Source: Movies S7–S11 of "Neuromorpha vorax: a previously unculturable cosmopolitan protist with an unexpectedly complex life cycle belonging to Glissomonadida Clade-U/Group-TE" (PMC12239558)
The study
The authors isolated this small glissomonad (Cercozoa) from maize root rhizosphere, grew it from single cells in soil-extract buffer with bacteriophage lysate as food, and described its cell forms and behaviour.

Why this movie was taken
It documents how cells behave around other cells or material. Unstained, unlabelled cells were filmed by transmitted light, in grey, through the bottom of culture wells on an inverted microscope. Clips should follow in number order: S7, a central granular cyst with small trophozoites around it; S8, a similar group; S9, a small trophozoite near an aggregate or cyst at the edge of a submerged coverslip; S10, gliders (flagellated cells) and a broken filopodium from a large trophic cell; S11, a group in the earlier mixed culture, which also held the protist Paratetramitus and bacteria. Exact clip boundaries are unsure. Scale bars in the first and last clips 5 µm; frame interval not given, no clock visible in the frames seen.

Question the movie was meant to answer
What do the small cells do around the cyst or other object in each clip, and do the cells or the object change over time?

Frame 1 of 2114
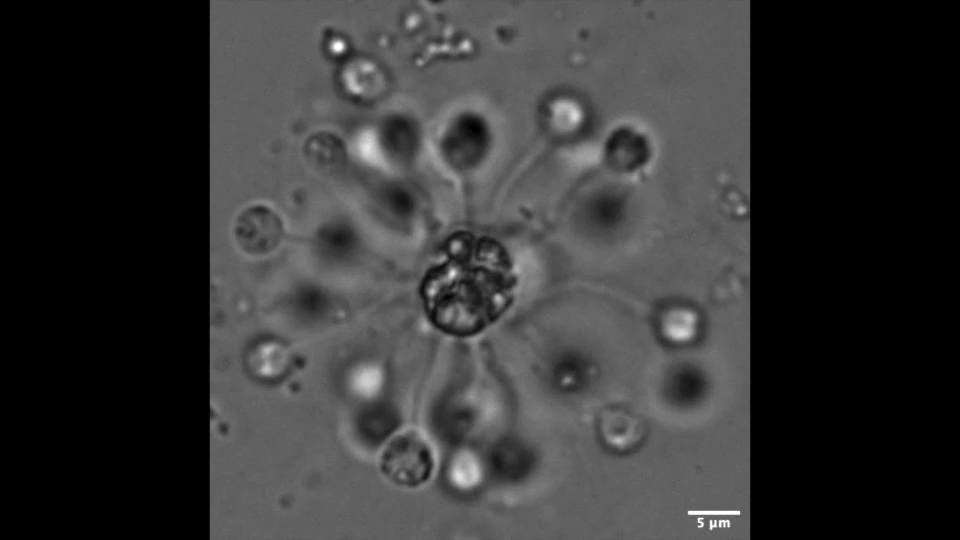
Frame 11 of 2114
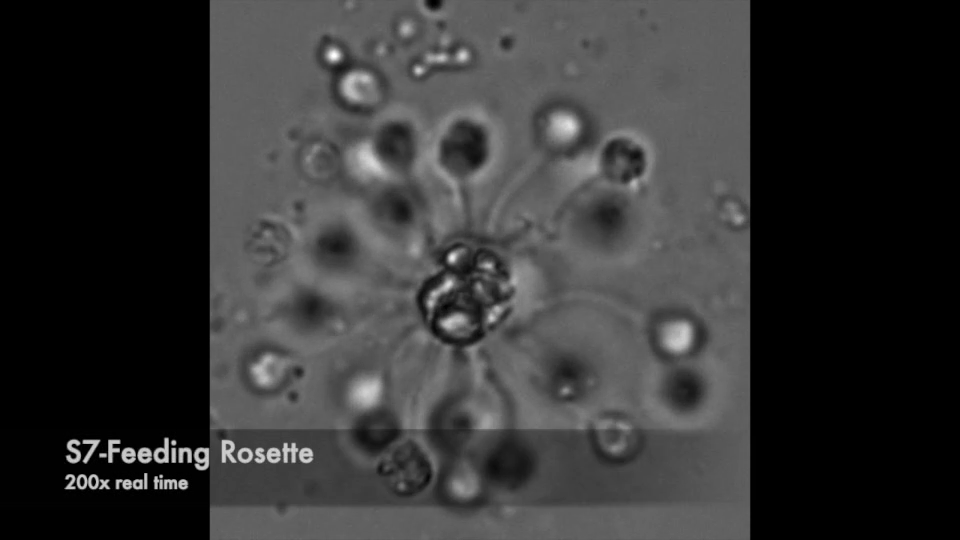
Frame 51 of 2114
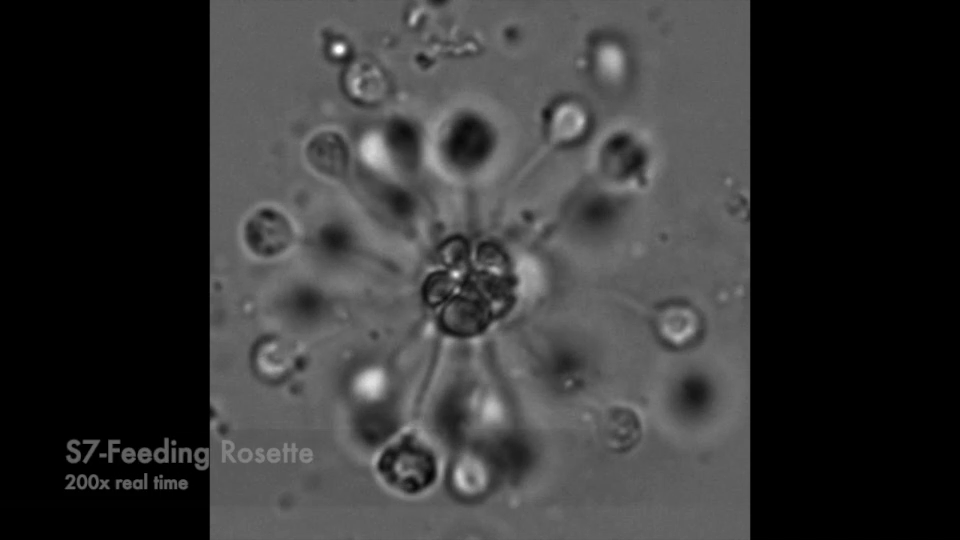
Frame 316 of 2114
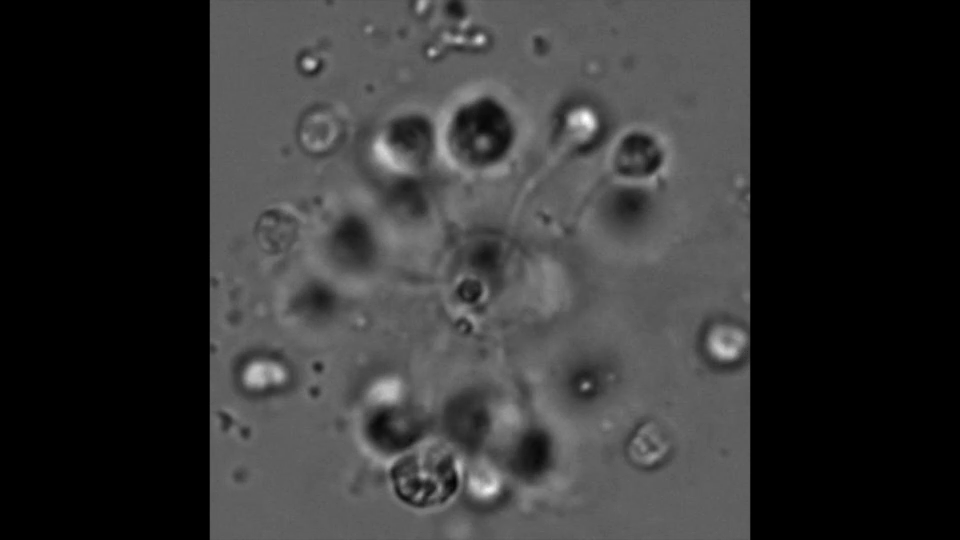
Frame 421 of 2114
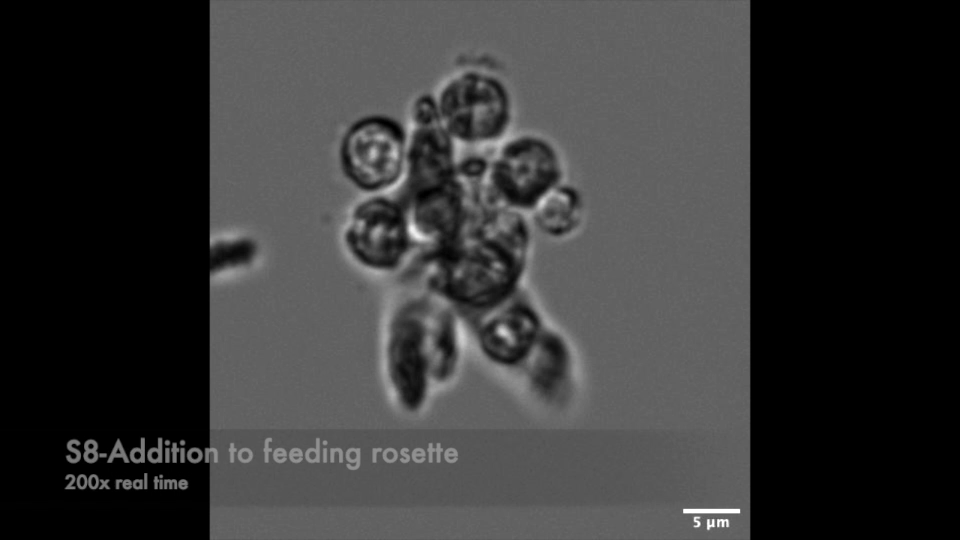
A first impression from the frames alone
Tethered cells stand off from a subdivided body whose units vanish one by one inside a persistent shell. The frames show five or six packed units falling to about four, then two, then one, then small remnants, while a smooth round outline of the original size remains. The trophozoites stay roughly a body-width of the target away, joined by thin threads, and never press on it. Loss of discrete units in sequence suggests that each unit is opened and drained separately, and not that the whole cyst lyses at once. Related protists often perforate or engulf prey at close contact, so draining from a distance through threads would be unusual. Transfer along the threads is inferred; no cargo is seen. Autolysis, leakage or exit of some units is still possible.

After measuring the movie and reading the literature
Ring of tethered cells empties a sibling cyst
About twenty small soil protists on thin threads surround one cyst of their own species while the dense granules inside dwindle until almost only the round shell is left; the paper already reports the feeding, the threads and the loss of the granules.

What this movie cannot show comes first. There is no dye, no unattended cyst for comparison, and no cargo seen on the S7 threads. That the tethered cells eat the cyst is an inference.

What is seen is clear, in one rosette. A cyst about 10 um wide holds at least five or six dense bodies, ringed by small cells on thin threads. The bodies fall to about four, two, one, and finally two tiny remnants, while the round outline stays. The outline is 9.6-9.8 um across in 10 of 14 fitted frames; the other four gave 7.5-7.8 um, which I read as a defocused inner ring. Emptying persists through both focal phases, so focus drift does not explain it.

The cells stand mostly 4-15 um off in projection, with unidentified nearer blobs in 3 of 17 frames. This is not a rule: in 2 of 3 rosette clips (S8, S11) the cells sit close, and neither empties in its short span. S9 shows one long thread and a dwindling target.

The claim that units are opened one by one goes too far. The paper calls them refractile granules of a single cyst. Which thread touches which granule was not scored. At the first re-measured drop, frames 157-161, granules of 20-23 and 29-44 um3 are replaced by one of 50-61 um3, as fusion would give. At the second, frames 221-225, about 88-93 um3 before the event is followed by 79, then 52 by frame 241 and 43 by 245. That fits fusion with fast loss, or simple loss of one granule. So 1 of 2 events supports fusion. The last granule dwindles from 4.4 um at frame 245 to 1.8 um at 333, but two granules measured over frames 201-217 did not shrink, so loss is not steady for all.

I saw no granule leave the shell in sampled frames, which argues against hatching. Leakage remains possible.

The source paper already tells the main story: filaments 10-15 um long penetrate the cyst and embed in granules, which slowly disappear before the feeders become gliders. Figure 4 shows this very rosette from packed cyst to nearly empty ring. Outside it, the nearest case I opened is joint sucking of prey by Syssomonas and Pigoraptor; Orciraptor, a cercozoan, feeds through a hole with its body outside.

Left as new is one possible fusion of granules during feeding. The paper mentions merging only during encystment. Filming every frame in depth, beside an unattended cyst, would settle it.

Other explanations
1. Each unit opened and drained separately, one by one (first reader). For: discrete outlines; at 221-225 the volume soon equals one granule (43 um3 at 245 against 88 before), as if the other was lost. Against: at 157-161 the successor has the summed volume. Thread-to-unit contact was never scored. About 20% as a strict rule.
2. Autolysis or leakage with trophozoites scavenging. For: no control cyst. Against: outline intact, threads attached throughout the loss. About 10%.
3. Hatching or exit of units. For: granular cysts may divide into gliders. Against: no unit crosses the shell in sampled frames. About 3%.
4. Focus drift. For: strong focal swings bias every diameter here. Against: emptying holds in bright and dark phases and with a sharp shell. Under 3% for the emptying; it does affect the size curve.
5. Stacking in depth instead of fusion at the two count drops. For: single 2D plane. Against: the second granule does not reappear. About 25% per event.

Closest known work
PMC12239558 (opened): the source, same rosette and same explanation. Left as new: only measurements, and a possible granule fusion in 1 of 2 candidate events.
PMC7147346 (opened at passages): nearest outside case. Syssomonas and Pigoraptor jointly suck out the cytoplasm of large prey, membrane not ingested, more cells attracted. Differs: opisthokonts, direct adhesion and partial merging of feeders, other species as prey.
PMC9721047 (opened at passages): Orciraptor, a cercozoan, sends pseudopodia through a dissolved wall hole while its body stays outside. Differs: contact at the wall, algal prey, no rosette described there.
PMC9027189, PMC11358034, PMC11822879 (not opened; search abstracts only): tubular-tether myzocytosis in Colpodella, vampyrellid content extraction, Orciraptor scavenging; leads, not tests.

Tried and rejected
Circle Hough for the shell was unstable. Ring fit missed the shell in 4 of 14 frames. First single-seed granule fits failed for some packed granules, so I repeated them with 18 seeds; this weakened the second fusion event, which I had earlier called conserved from frames 221 and 225 alone. Shrinkage of the top-right granule before frame 97 looked real by eye but the fit gave 26-32 px with no clear trend after frame 57: it does not support in-place shrinkage of that granule. The lower and upper granules did not shrink over frames 201-217 (42 to 49 and 46 to 44 um3), so steady shrinkage of every granule is not shown. Cell counts over time were dropped, since segmentation varied from 8 to 19 with focus. S8 centre size was flat, 66-70 px, but with wide scatter, so a weak negative. Times in minutes are not given because one-to-one export of frames was not verified.

